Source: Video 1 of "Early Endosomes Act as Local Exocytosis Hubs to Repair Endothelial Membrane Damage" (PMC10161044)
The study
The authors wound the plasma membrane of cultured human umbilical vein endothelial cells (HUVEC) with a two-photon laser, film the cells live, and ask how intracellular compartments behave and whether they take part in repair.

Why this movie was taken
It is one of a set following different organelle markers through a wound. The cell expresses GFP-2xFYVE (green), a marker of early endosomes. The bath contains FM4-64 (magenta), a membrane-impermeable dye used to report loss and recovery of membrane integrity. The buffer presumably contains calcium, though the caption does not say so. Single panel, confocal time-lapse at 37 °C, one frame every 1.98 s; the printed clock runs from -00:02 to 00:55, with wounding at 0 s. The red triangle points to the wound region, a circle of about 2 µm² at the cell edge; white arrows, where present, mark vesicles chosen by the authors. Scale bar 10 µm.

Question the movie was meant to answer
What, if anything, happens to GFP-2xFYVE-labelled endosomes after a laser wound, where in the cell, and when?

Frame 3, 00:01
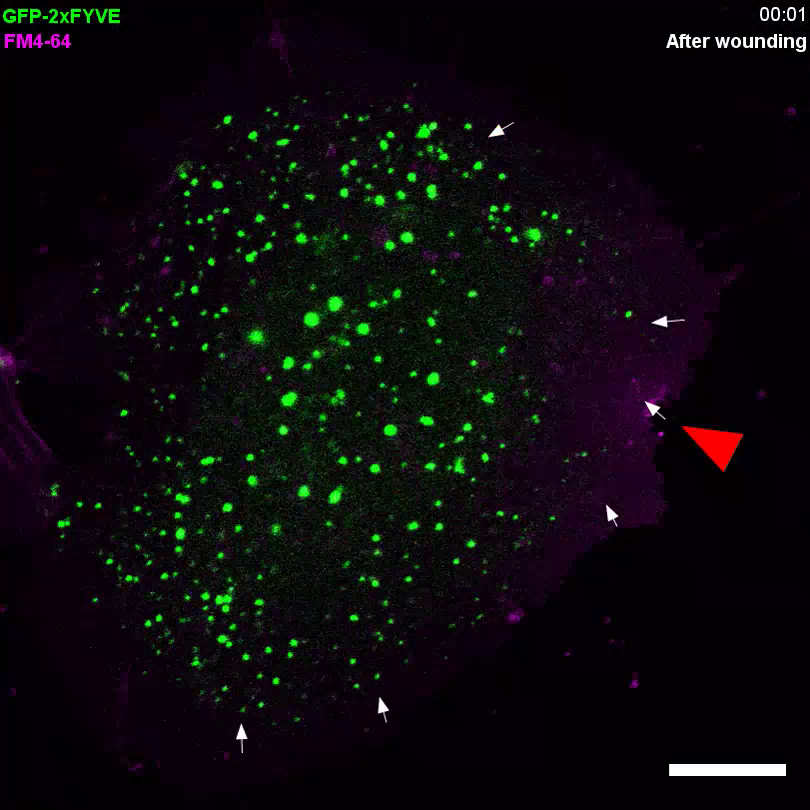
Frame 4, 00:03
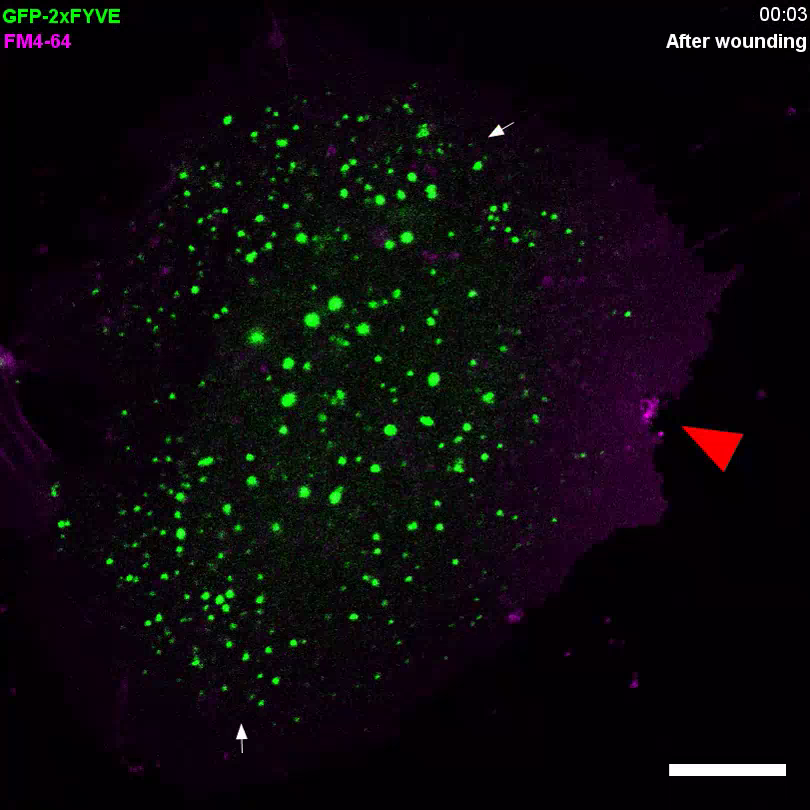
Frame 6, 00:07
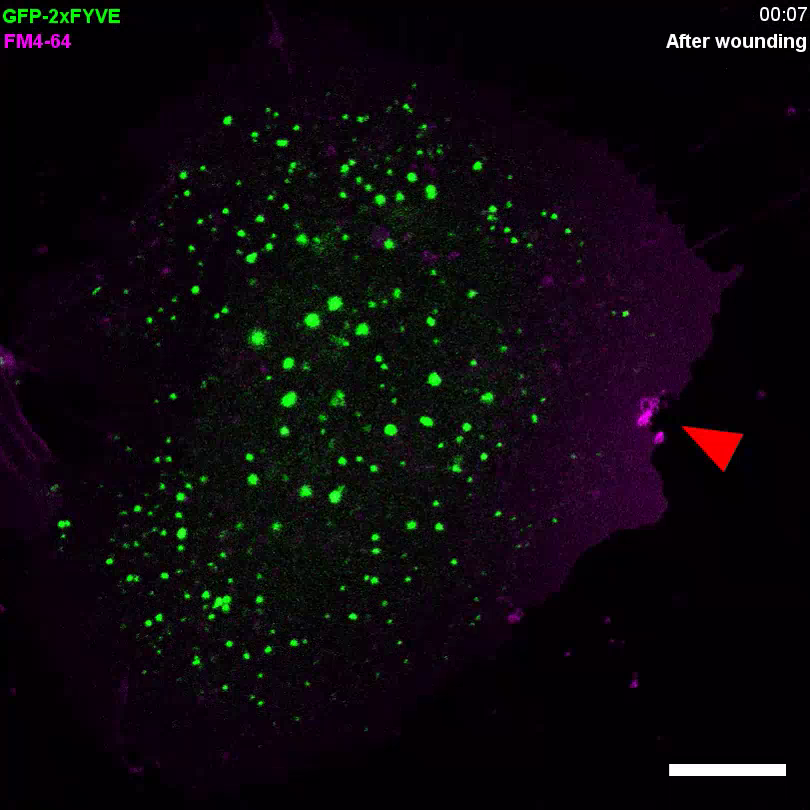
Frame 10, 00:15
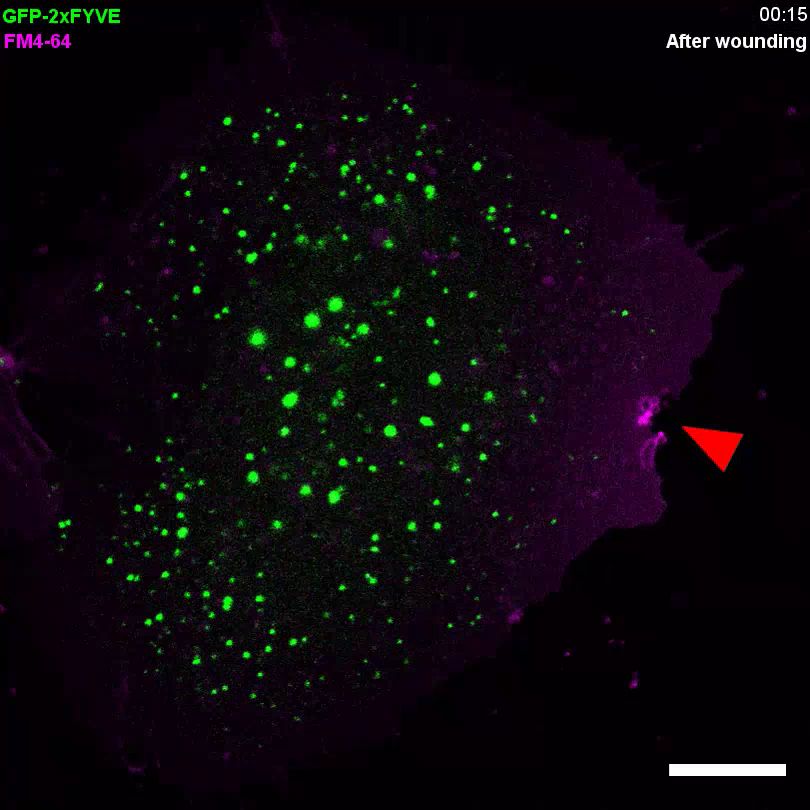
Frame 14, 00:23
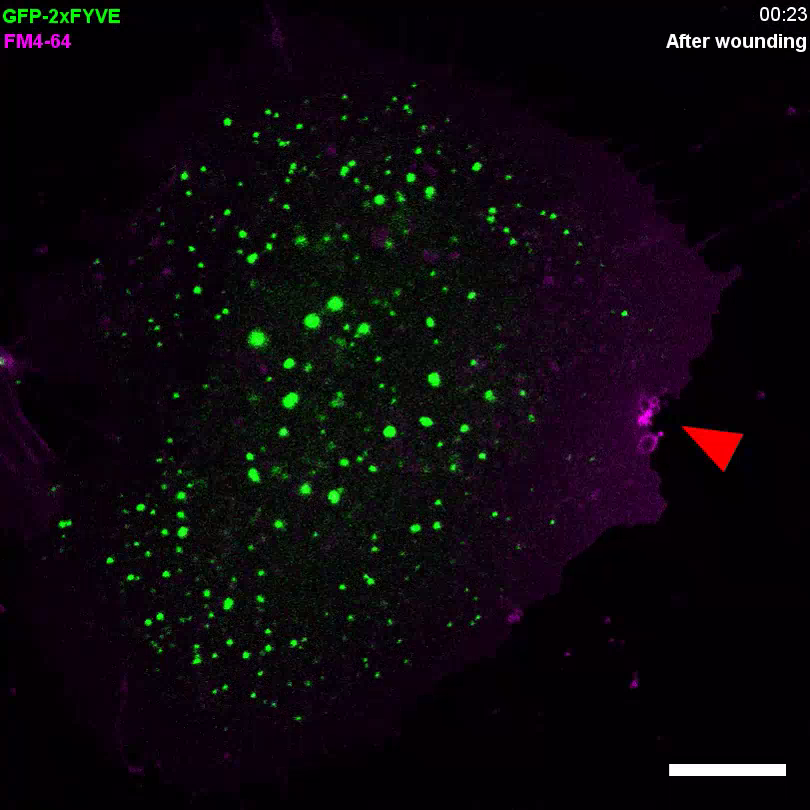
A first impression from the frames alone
FM4-64 brightens across a broad lamella, out to its fine edge, within one frame interval, in the same zone that loses its endosomes. Seen: at 00:01 the whole wound-side lamella is brighter, out to its spiky margin, over distances much larger than the ~2 µm² target. This zone roughly matches the endosome-cleared zone. Known: lateral diffusion in membrane is too slow for that, so dye would have to travel through the cytosol. FM dyes also brighten when phospholipids are scrambled and anionic lipid is exposed. Inference: part of this signal may be calcium-activated lipid scrambling, or added endosomal membrane at the surface, and not dye entry. In that case the plateau in dye would be a weaker readout of resealing than assumed.

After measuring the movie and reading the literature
Wound dye floods the cell edge, then slows
In all three wounded cells examined, a membrane dye brightened a strip of cell edge reaching about 10 micrometres or more from a tiny laser wound within 2-6 seconds and then spread much more slowly; calcium-free stills in the paper show similar brightening, so dye leaking in through the hole is the likeliest, but untested, cause.

The tests that would settle the cause (a second impermeant dye, a phosphatidylserine probe, scramblase loss, washout, z-sections) do not exist in this material. What follows separates what is seen from what is inferred.

Seen in 3 of 3 cells: after wounding, FM4-64 brightens around the wound well beyond the 2 um2 target. In the main movie it more than doubles at 4-16 um while far cell and bath stay flat, and masking all pixels that ever held green does not change this. The rim brightens as much as the interior. The rise is not complete in one frame: the first post-wound frame holds 52%, 28% and 24% of the frame-9 value in the main movie and Videos 2 and 3. Fill generally falls with distance, though the main lower side is flat out to 16 um.

The spread then slows. Half-distance stays at 13-14 um in the main movie, peaks at 10 um in Video 2 and 12 um in Video 3. It does not stop: rings at 16-25 um keep gaining slowly, and Video 2 keeps rising in total. Lateral membrane diffusion is too slow for the first phase in all three cells under a crude model. That part of the reader's reasoning holds. Cytosolic passage followed by capture on membranes is inference.

The zone resembles the zone of endosome loss, but at equal distance lost spots did not consistently sit in brighter dye than kept spots, and in the LAMP1 movie the brightest dye overlies mostly surviving spots.

Scrambling or added membrane is not needed for brightening: 4 of 4 calcium-free cells pictured brighten, and whole-cell curves overlap for about 15 s. VAMP2 depletion increases the signal. But only one EGTA cell is shown early, with a patch of 8-9 um at 1.99 s. Several points run the other way: the main cell reaches further than that still, the calcium curve looks slightly higher at its first points, the EGTA zone is only 22-24 um wide after 75 s, and VAMP2-depleted cells in calcium exceed EGTA cells, which the authors ascribe to clustered internal membranes. Ionophore raises surface FM4-64 binding in Jurkat cells. A calcium-dependent share therefore cannot be ruled in or out.

The brightening is the paper's own entry assay, visible in Figs 1A, 4A and S5. Its plateau still separates calcium from EGTA cells in Fig S1B. The only addition here is a radial time course in three cells.

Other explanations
1. Calcium-activated lipid scrambling adds a substantial part (about 20%; untested here). For: ionomycin raises reversible FM4-64 surface binding in Jurkat cells with membrane expansion (PMC6345885); the wound calcium wave covers this zone in about 1.5-3 s (Fig 4B,C); VAMP2-depleted cells in Ca2+ exceed EGTA cells (Fig 6F); the points listed 'against' above. Against: brightening in 4 of 4 EGTA cells pictured. The authors attribute the Fig 6F excess to annexin-clustered internal membranes.
2. Endosomal membrane added to the surface (about 5% as main cause). Against: EGTA cells brighten with endosomes retained (2 of 2 in Fig S5) and no TfR exocytosis (Fig 4A); VAMP2-depleted cells, with fewer exocytic events, take up more dye; Video 2 is brightest where only 35% of spots were lost within 8 um.
3. Lateral diffusion in the plasma membrane: rejected for the early phase in 3 of 3 cells under a crude radial model.
4. Artefact: gain and bleed-through excluded in the main movie. Wound-side change of lamella thickness or focus is not excluded, though a twofold rise makes it unlikely as the whole cause.

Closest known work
Nearest: PMC10161044 (source, opened in passages): same brightening, read as dye influx, shown as stills and whole-cell means. Left as new: only the radial time course (fast to about 8-14 um, then slow) in 3 cells, a descriptive detail.
PMC6345885 (opened in passages): Ca2+ ionophore raises reversible FM4-64 binding and membrane area in Jurkat cells; without TMEM16F area falls. Same dye and calcium trigger; no wound, T cells, whole-cell.
PMC8371123 (opened in passages): TMEM16F and dynamin control opening of membrane reservoirs; no wound experiment in what I read.
PMC13738708 (opened, only abstract-length text): endothelial laser injury, calcium wave versus phosphatidylserine externalization; tissue scale, no FM4-64 in what I read.
PMC9527316 (abstract in search only): S100A11/annexin repair in endothelial cells.

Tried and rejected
Single diffusion coefficient from frame-3/plateau ratios: 23-126 um2/s, but main lower side hit the search limit at 300, so orders of magnitude only. A clamped-source model gave best f3 values of 100, 50 and 10 for the three cells, not the same numbers. One coefficient for early and late: rejected in main and Video 3; in Video 2 no late value fitted well. Spot-level link between endosome loss and FM4-64 gain at equal distance: inconsistent. Spike brightness: uninformative. Cell area 880.6 to 894.4 um2: not used, a brighter rim simply crosses the threshold. EGTA distances and curve overlap are by eye from compressed figures.

